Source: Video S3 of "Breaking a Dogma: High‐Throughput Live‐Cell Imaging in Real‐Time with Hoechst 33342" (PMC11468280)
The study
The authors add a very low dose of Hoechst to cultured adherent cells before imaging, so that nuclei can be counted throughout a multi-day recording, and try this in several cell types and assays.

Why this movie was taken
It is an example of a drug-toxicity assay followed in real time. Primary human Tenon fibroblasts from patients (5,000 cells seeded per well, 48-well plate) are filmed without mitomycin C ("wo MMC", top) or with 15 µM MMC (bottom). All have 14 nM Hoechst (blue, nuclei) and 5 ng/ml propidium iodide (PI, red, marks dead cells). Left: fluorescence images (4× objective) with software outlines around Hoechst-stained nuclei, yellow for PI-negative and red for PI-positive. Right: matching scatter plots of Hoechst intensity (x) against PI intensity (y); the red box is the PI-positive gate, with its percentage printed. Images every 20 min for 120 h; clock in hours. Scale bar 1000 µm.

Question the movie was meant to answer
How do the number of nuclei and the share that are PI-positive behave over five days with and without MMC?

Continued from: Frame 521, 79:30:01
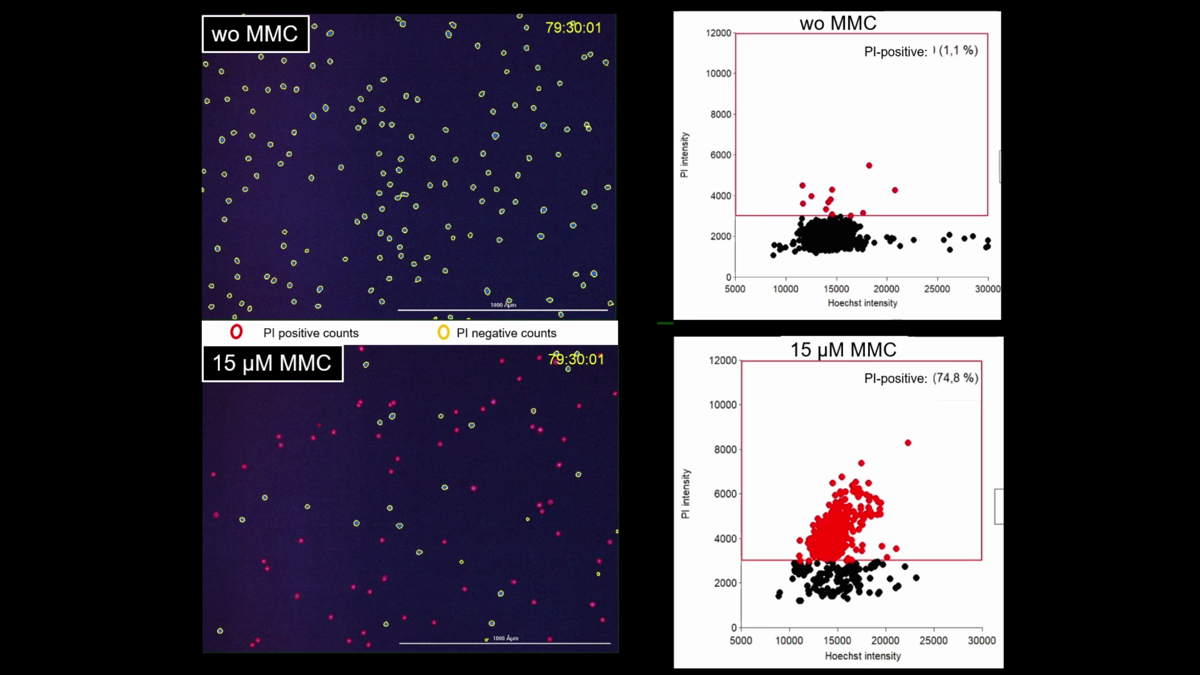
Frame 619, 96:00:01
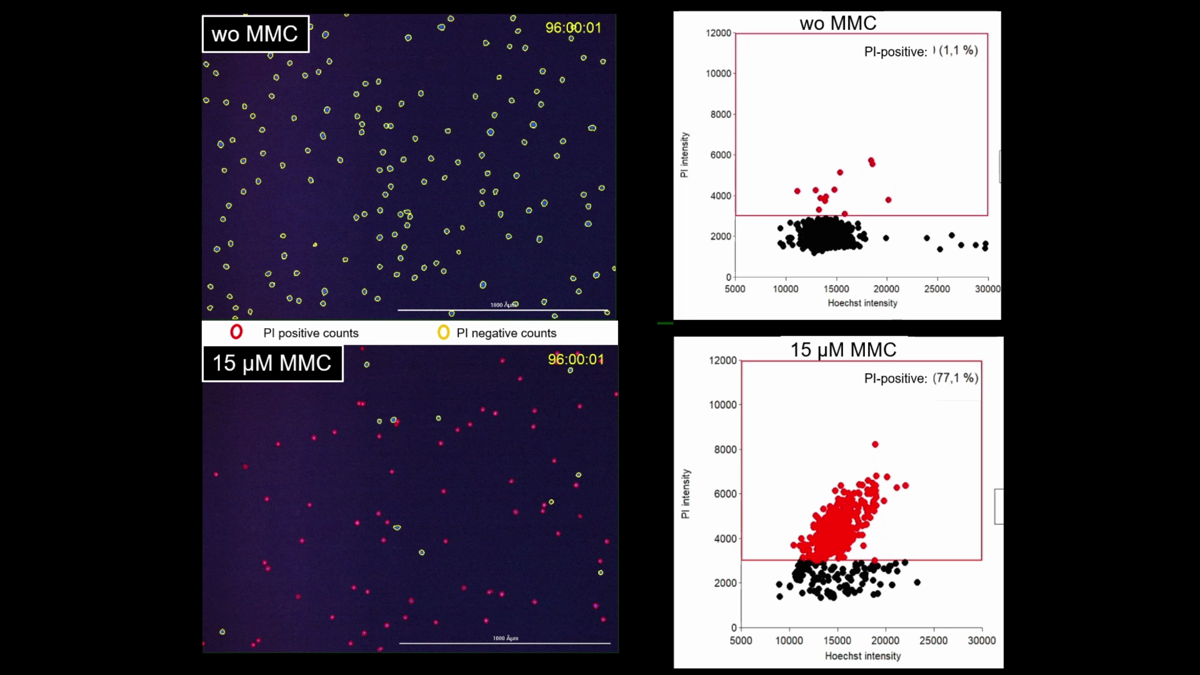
Net accumulation of dead cells in the MMC well has nearly stopped: PI-positive nuclei rise only from 74.8% to 77.1%, wavering between about 75% and 79%. The PI-negative fraction shrinks by about 0.6% per hour, against 2.4% before.

A resistant remnant isn't the best reading, though. In the field, intact nuclei still fall from just over twenty to about eleven, and several spots that held intact nuclei now hold PI-positive ones. PI-positive nuclei nevertheless stay near sixty because corpses are also lost, and the total in the field falls for the first time, by nearly a tenth. Two dead nuclei that had already faded below the gate disappear by 86 h, so degradation accounts for at least part of this; others may detach. Death and corpse loss thus partly cancel. Many PI-negative points in the plot form a loose cloud just below the gate, unlike the compact untreated cluster; some are probably faintly stained dead nuclei, which would overstate survival.

Untreated fibroblasts remain viable and motile at 0.8–1.3% PI-positive. Their number holds near 137 in the field despite open space, so any division is now at most slow.

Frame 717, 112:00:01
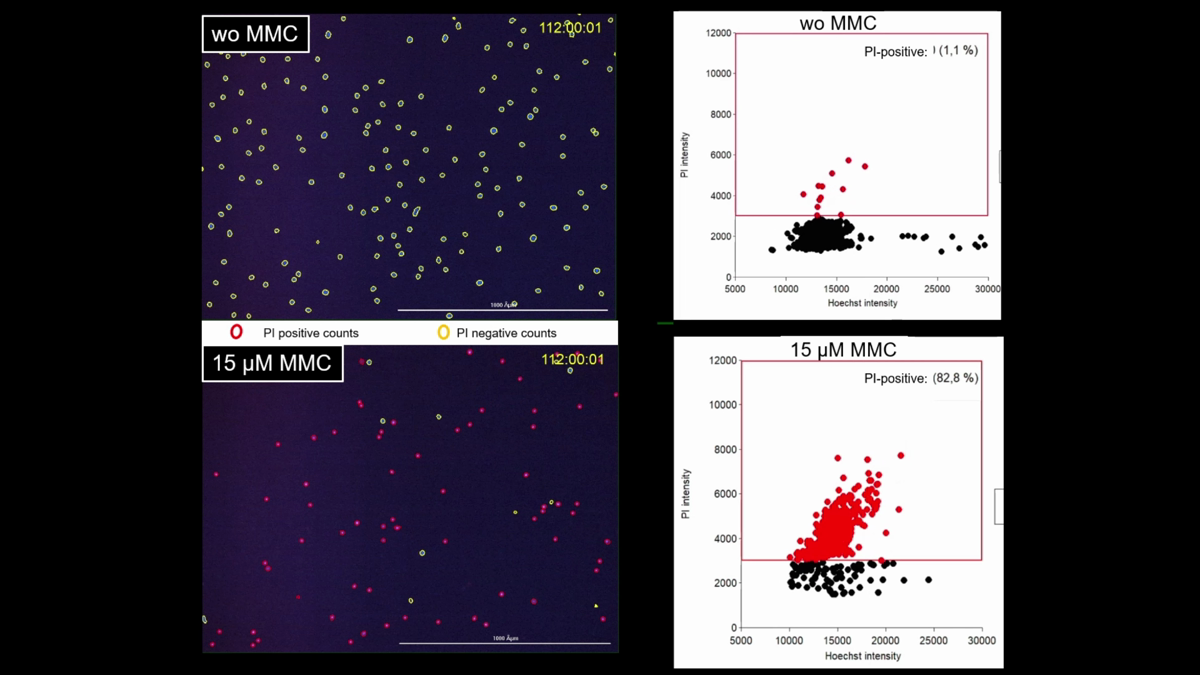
The remaining MMC-treated fibroblasts are still being lost slowly. PI-positive nuclei rise unevenly from 77.1% to 82.8%, with successive readings differing by up to two points, so the near-halt in my last note was a lull: the PI-negative fraction shrinks by about 1.8% per hour here, though by only about 1.2% averaged since 79.5 h. In the field, a few intact nuclei disappear, with a PI-positive nucleus now at or near the site of at least one. No regrowth appears, consistent with lasting crosslink damage.

About nine PI-negative outlines remain, but not all need be living cells. Three small ones can be followed back to nuclei that were PI-positive for many hours. One, intact at 73 h and PI-positive from about 76 h, slips below the gate by about 101 h and keeps shrinking, as expected if dead nuclei fade while their DNA degrades. A corpse can thus count as dead for only about a day before it is scored as negative, which supports my suspicion that true survival is below the 17% implied.

Untreated fibroblasts keep moving at 1.0–1.3% PI-positive without clear expansion. Their viability indicates that neither dyes nor repeated illumination explains the MMC deaths.

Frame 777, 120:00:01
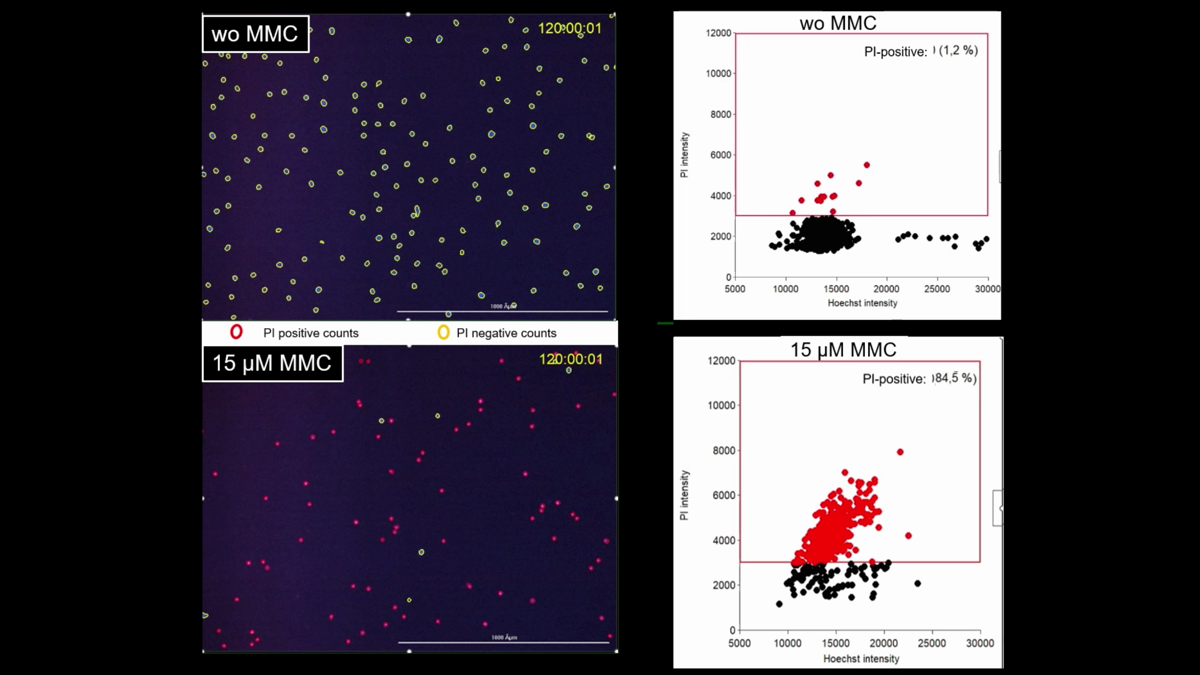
MMC-treated fibroblasts end the recording as a mostly dead, non-recovering population. The PI-positive share goes from 82.8% to 84.5%, but readings range from 80.8% at 113 h to 84.5% already at 116.5 h and 82.6% after that, so the net rise is within scatter. A brief return of the treated plot to a mostly PI-negative pattern near 119.5 h is a misplaced panel, identical to the one at time zero, and the dead nuclei in the field are unchanged.

Death has not quite stopped: one nucleus beside an older corpse turns PI-positive in place. But the fall in PI-negative outlines from about ten to six is mostly not new death. Three of those lost are former PI-positive nuclei that had already shrunk below the gate and now vanish. The remaining PI-negative objects are therefore probably a mix of a few survivors and faint corpses.

Untreated fibroblasts remain motile at 0.9–1.2% PI-positive, without clear expansion. Over five days, MMC thus killed after a delay of about a day, probably through unrepaired crosslinks. Control nuclei in the field rose by about 40%, mostly between 34 and 70 h and with divisions visible, while treated nuclei never increased after the first hours. The movie therefore shows the killing clearly and supports a block to division, though death itself limits that comparison.

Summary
Tenon fibroblasts attach, crawl and divide. MMC crosslinks DNA, and PI reports only the late loss of membrane integrity. Both wells began sparse and nearly matched (7.9% PI-positive untreated, 7.6% treated). Over the first hours more nuclei were detected and Hoechst brightened, mainly dye loading, while early dead cells were diluted or faded; the shares fell to 2.9% and 1.6% by 14 h.

Treated cells stayed at about 2–3% until about 22 h, then died asynchronously: 12.8% at 30.5 h, 44.2% at 47 h, half by about 51 h and 74.8% at 79.5 h. Many nuclei turned PI-positive where intact ones had sat, and most corpses stayed attached. The rise then slowed unevenly to 84.5% at 120 h, with few intact nuclei left and no regrowth. Some late PI-negative objects were corpses that had shrunk and lost PI before vanishing. The delay suggests that DNA damage accumulated consequences before membranes failed, but the movie doesn't show that mechanism. A similar delay is reported after a five-minute, 0.04% MMC pulse, where Tenon fibroblast death became evident only after 36 h and reached half at 72–74 h (PMC11964264). Untreated cells remained motile, at about 1% PI-positive from 47 h, and visibly divided from about 26 h.

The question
The movie answers the PI part clearly and the number part partly. Without MMC, the PI-positive share falls from 7.9% to 1.2%; with MMC it dips to about 2%, then climbs from about 22 h to 84.5% (compare 3, 47, 79.5 and 120 h).

Untreated nuclei in the field stay near 100 from 0.5 to 24 h, rise to about 129 at 47 h and 137 at 70 h, then level off; the earlier jump from time zero is mostly detection. PI-positive points divided by the printed share give a similar picture for the larger plotted sample, roughly 650 nuclei before 30 h and 1,000 after 47 h. Treated nuclei stay near 80 in total until about 80 h and then fall to about 70, as intact ones drop from about 80 to six. The displayed treated field also lags the plotted sample at first (about 15% against 44% PI-positive at 47 h) and overtakes it by 96 h. Total counts are not printed, one well per condition is shown, and faint corpses blur the gate, so neither proliferation nor survival is precise.

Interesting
1. MMC killing begins at 22–25 h, close to the first clear control division near 26 h and before the main control growth at 34–47 h. Cells meeting crosslinks as they replicate would explain this timing. Yet controls grew by only about 40%, whereas more than 80% of treated cells died, so many may die without dividing; blocked transcription or redox damage could contribute. In other human fibroblasts, MMC apoptosis depended partly on reactive oxygen and PERK signalling (PMC3606443). Confidence is low to moderate, because death could hit in S phase without any division. Test by EdU labelling with γH2AX, and by treating serum-starved cells.

2. Among dead nuclei, PI rises with Hoechst, forming a diagonal cloud at 79.5 and 120 h. This could reflect DNA content, so G1 and G2 cells both die, differing compaction, or corpse age, since individual corpses are seen shrinking and losing PI. The pattern is clear; its cause is uncertain, since uneven illumination or segmentation could create it. Test with a FUCCI reporter, single-nucleus tracking after death and flat-field-corrected integrated intensity.

3. The main Hoechst cluster drifts down from about 16,000 at 14 h to 14,000 late in both wells, while the field background also darkens in both. A shared cause such as dye depletion or bleaching therefore fits better than dilution by division. In the untreated well only, a small, very bright, PI-negative group persists; polyploid, mitotic or condensed nuclei could explain it. Confidence is moderate in the pattern and low in the causes. Test with dye replenishment, unilluminated wells, and single-cell tracking with phospho-histone H3 and caspase staining.

